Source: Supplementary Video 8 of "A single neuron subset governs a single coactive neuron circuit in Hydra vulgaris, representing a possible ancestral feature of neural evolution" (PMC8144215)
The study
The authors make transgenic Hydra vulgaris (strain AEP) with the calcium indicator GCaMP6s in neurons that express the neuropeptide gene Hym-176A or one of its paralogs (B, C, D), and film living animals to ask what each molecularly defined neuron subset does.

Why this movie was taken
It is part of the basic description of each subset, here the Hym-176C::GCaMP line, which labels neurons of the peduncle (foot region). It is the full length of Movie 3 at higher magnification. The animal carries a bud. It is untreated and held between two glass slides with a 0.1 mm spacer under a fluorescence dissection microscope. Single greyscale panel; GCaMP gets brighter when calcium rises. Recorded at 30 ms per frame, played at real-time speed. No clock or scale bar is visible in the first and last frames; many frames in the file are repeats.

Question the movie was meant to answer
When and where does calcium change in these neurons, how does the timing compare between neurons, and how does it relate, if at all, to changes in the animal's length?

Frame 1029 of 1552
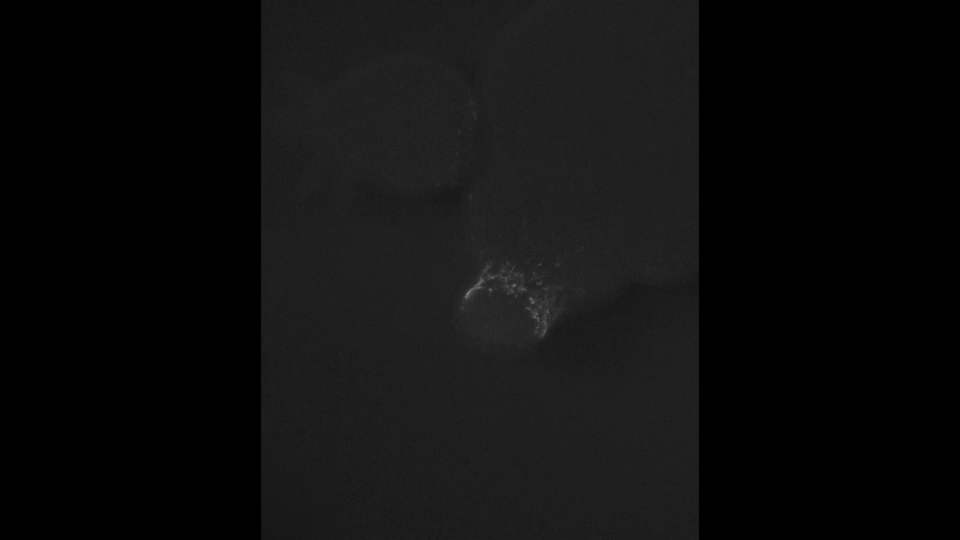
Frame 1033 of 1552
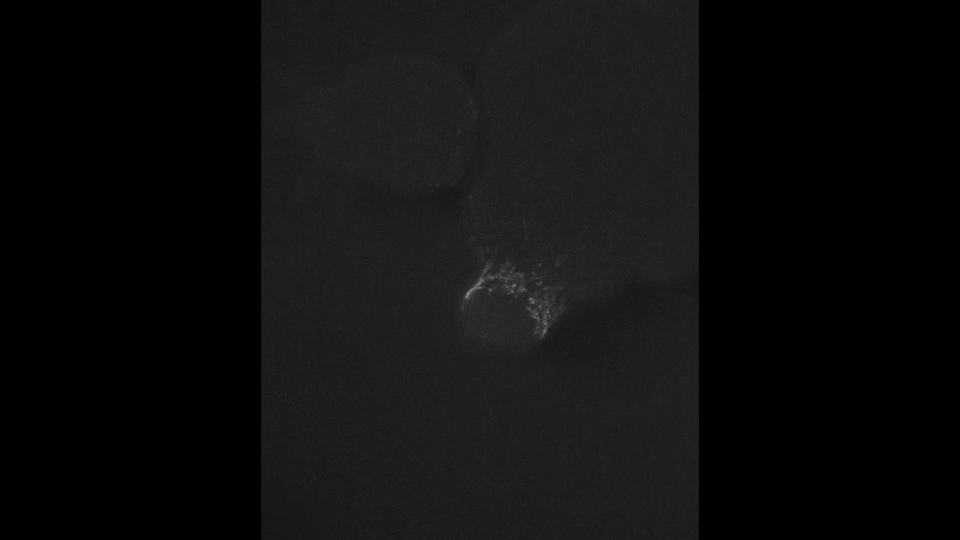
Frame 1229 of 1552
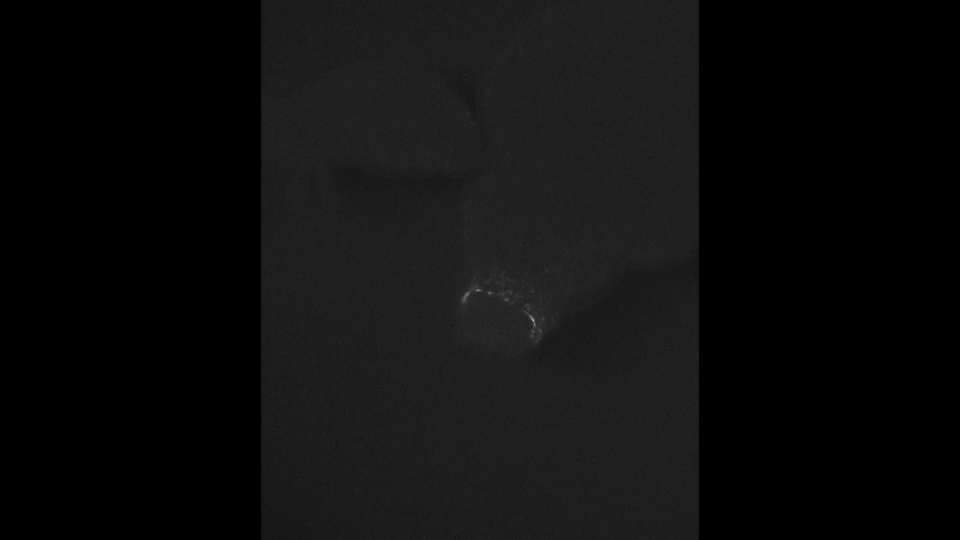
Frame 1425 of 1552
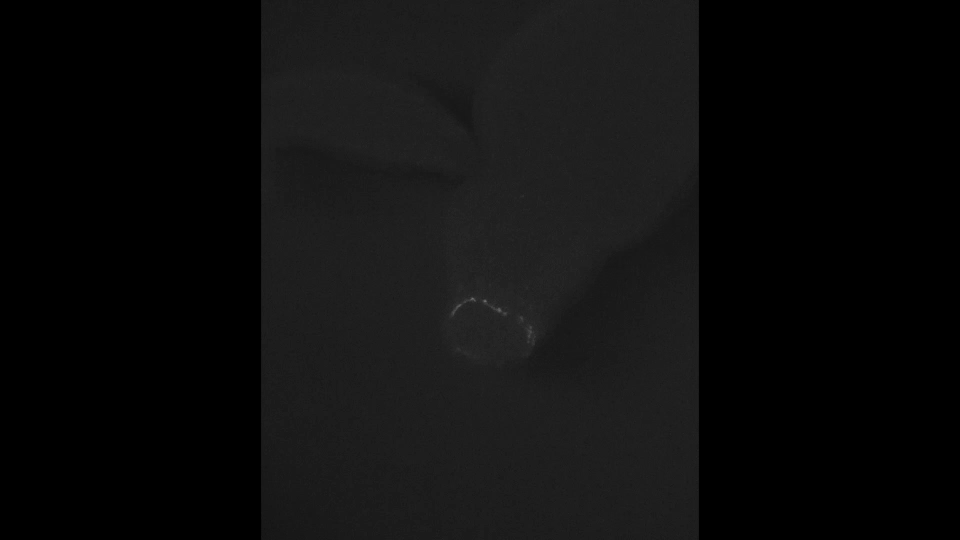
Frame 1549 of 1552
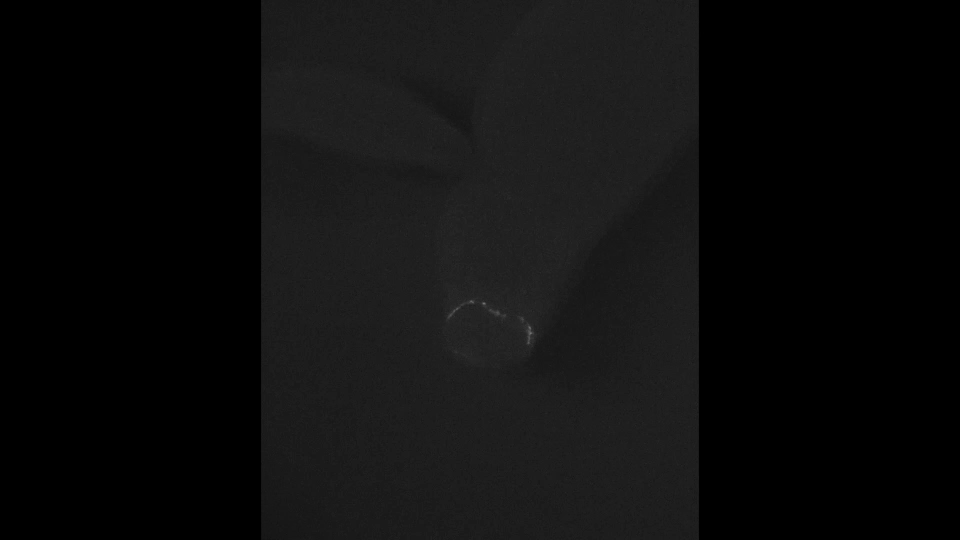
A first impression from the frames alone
A thin basal tier of the ring keeps its signal long after the rest has faded. Seen: after the twelfth event the scattered upper cells fade first, leaving a narrow, nearly continuous beaded line around the disc margin. Its beads keep their order for about 10 s, and it is still plain about 15 s after the last firing, whereas the ring at frame 1 showed only faint specks. Inference: the labelled population may have two tiers: scattered cells that follow each pulse, and a circumferential row of cells or a neurite bundle at the disc boundary with slower calcium recovery, higher resting calcium or continued firing after the burst. A tonic row there could serve attachment or disc posture. The main alternative is geometry: as the disc turns, cells and processes line up edge-on and add their signals; stronger indicator expression would also do this.

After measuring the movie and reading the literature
Foot-edge neurons stay lit and flash alone
In one Hydra, after the foot neurons had flashed together and faded, a thin row at the edge of the sticky disc stayed bright, and one stretch of it flashed twice more while the rest of the ring did not.

The limits first: this is one animal, no static marker was filmed, and 0 of 2 independent movies of the same line show the effect clearly (Movie 10 ends mid-burst, Movie 12 is drugged). Whether a margin tier exists as a class is untested.

Neurons of the Hydra peduncle are described in the source paper as one circuit firing as one. This movie holds twelve ring-wide pulses, the last at 33.86 s. The first reader saw a beaded line at the rim of the basal disc outlast the rest.

The line is there. The scattered upper cells lost over 90% of their signal between frames 1036 and 1340, while the left arc kept nearly half and two beads did not measurably fade over that span. It shows in Movie 3, the same recording. It is missing before the burst, when the foot was seen from the side.

The row is not uniform, however, nor silent. At about 40 s a right-hand segment doubled in brightness within about 0.15 s and decayed; at about 47 s the adjoining stretch rose in two steps. The upper cells and left arc did not change. Both stretches rose both times, so this may be one cell firing twice. The same difference measure at pulse 12 lights the whole ring. Turning or focus cannot easily produce such local jumps.

This sorts the reader's options. Continued local firing is supported, by two flashes. Slow recovery is not: the lone flash decayed in 57 file frames, against 71 for the upper cells, and the right arc dimmed between flashes. Tonic calcium in the left beads is open. They probably match cells 9 and 10 of the paper, which start near zero and end near three quarters of maximum, against simple bright labelling; but bead A brightens slowly without a pulse, as if turning into view, and barely responds to pulse 12.

The paper prints the evidence without remark. Of 24 parental cells in Fig. S2C, one (2643) jumps at about 40 and 47 s and two neighbours have smaller rises; Fig. 1E puts them near the edge next to the disc. Another cell near that edge, 2988, simply decays. The text notes varied time courses but, in the passages read, no firing after 33.86 s.

A later study with a red nuclear marker in these neurons stresses group synchrony in the passages read and has the tools to test this. A role in attachment is speculation. What is shown: at least one disc-margin unit fired apart from its supposed single circuit.

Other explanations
1. Geometry or focus: as the disc turns to face the viewer, margin cells line up. For: no line when seen from the side; beads brighten slowly from frame 940; movement throughout. Against: cannot make a sudden local jump with decay. About 50% as contributor, 15% as whole account. 
2. Static brightness from stronger expression. For: beads A and B barely decay, and bead A rose only 29.5 to 35.1 at pulse 12. Against: cells 9 and 10 start near zero. About 20% for the beads. 
3. Slow calcium clearance. For: left arc tau 129 against 71. Against: right segment tau 57; left arc overlaps several layers. About 20%, left arc only. 
4. Flash from a labelled non-neuronal cell or a neurite bundle. For: the element is elongated. No marker here to decide; about 15%. 
5. Movement artefact in the flashes: residues exist but are smaller and paired; under 5%.

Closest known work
Nearest opened: PMC8144215 (source). Same cells and recording, traces printed and varied time courses noted; left as new is only the reading: persistence placed at the margin, and local firing outside the 12 shared pulses, which qualifies its claim of one coactive circuit. PMC11452936 (opened, keyword passages only): Hym176C red nuclear marker with GCaMP7s; ec5 neurons fire synchronously in the contraction-burst circuit; passages read report no margin tier or lone firing; its data could test this. PMC10942621 (abstract opening only): nerve net architecture, may show foot neurite bundles. PMC8324302 (abstract opening only): oral and aboral networks differ; not within ec5. Four searches only.

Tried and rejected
Uniform slow recovery of the tier: rejected (lone flash tau 57 against 71; right arc fades between flashes). Saturation and repeated frames: none found. Movie 12: fits to 18 foot spots gave tau about 280-300 frames in some distal spots and 88-200 in most others, but two proximal ones gave 386 and 295; faint signal and procaine, so no tier claimed. Movie 10: some foot spots persist between pulses, no lone flash clearly seen, labels B and C mixed. No automated search for lone flashes was run in Movies 10 or 12, so their absence is by eye and kymograph. One set of Movie 3 views missed the foot and was redone. Fits to seg1, seg2 and beads after pulse 12 were uninformative.

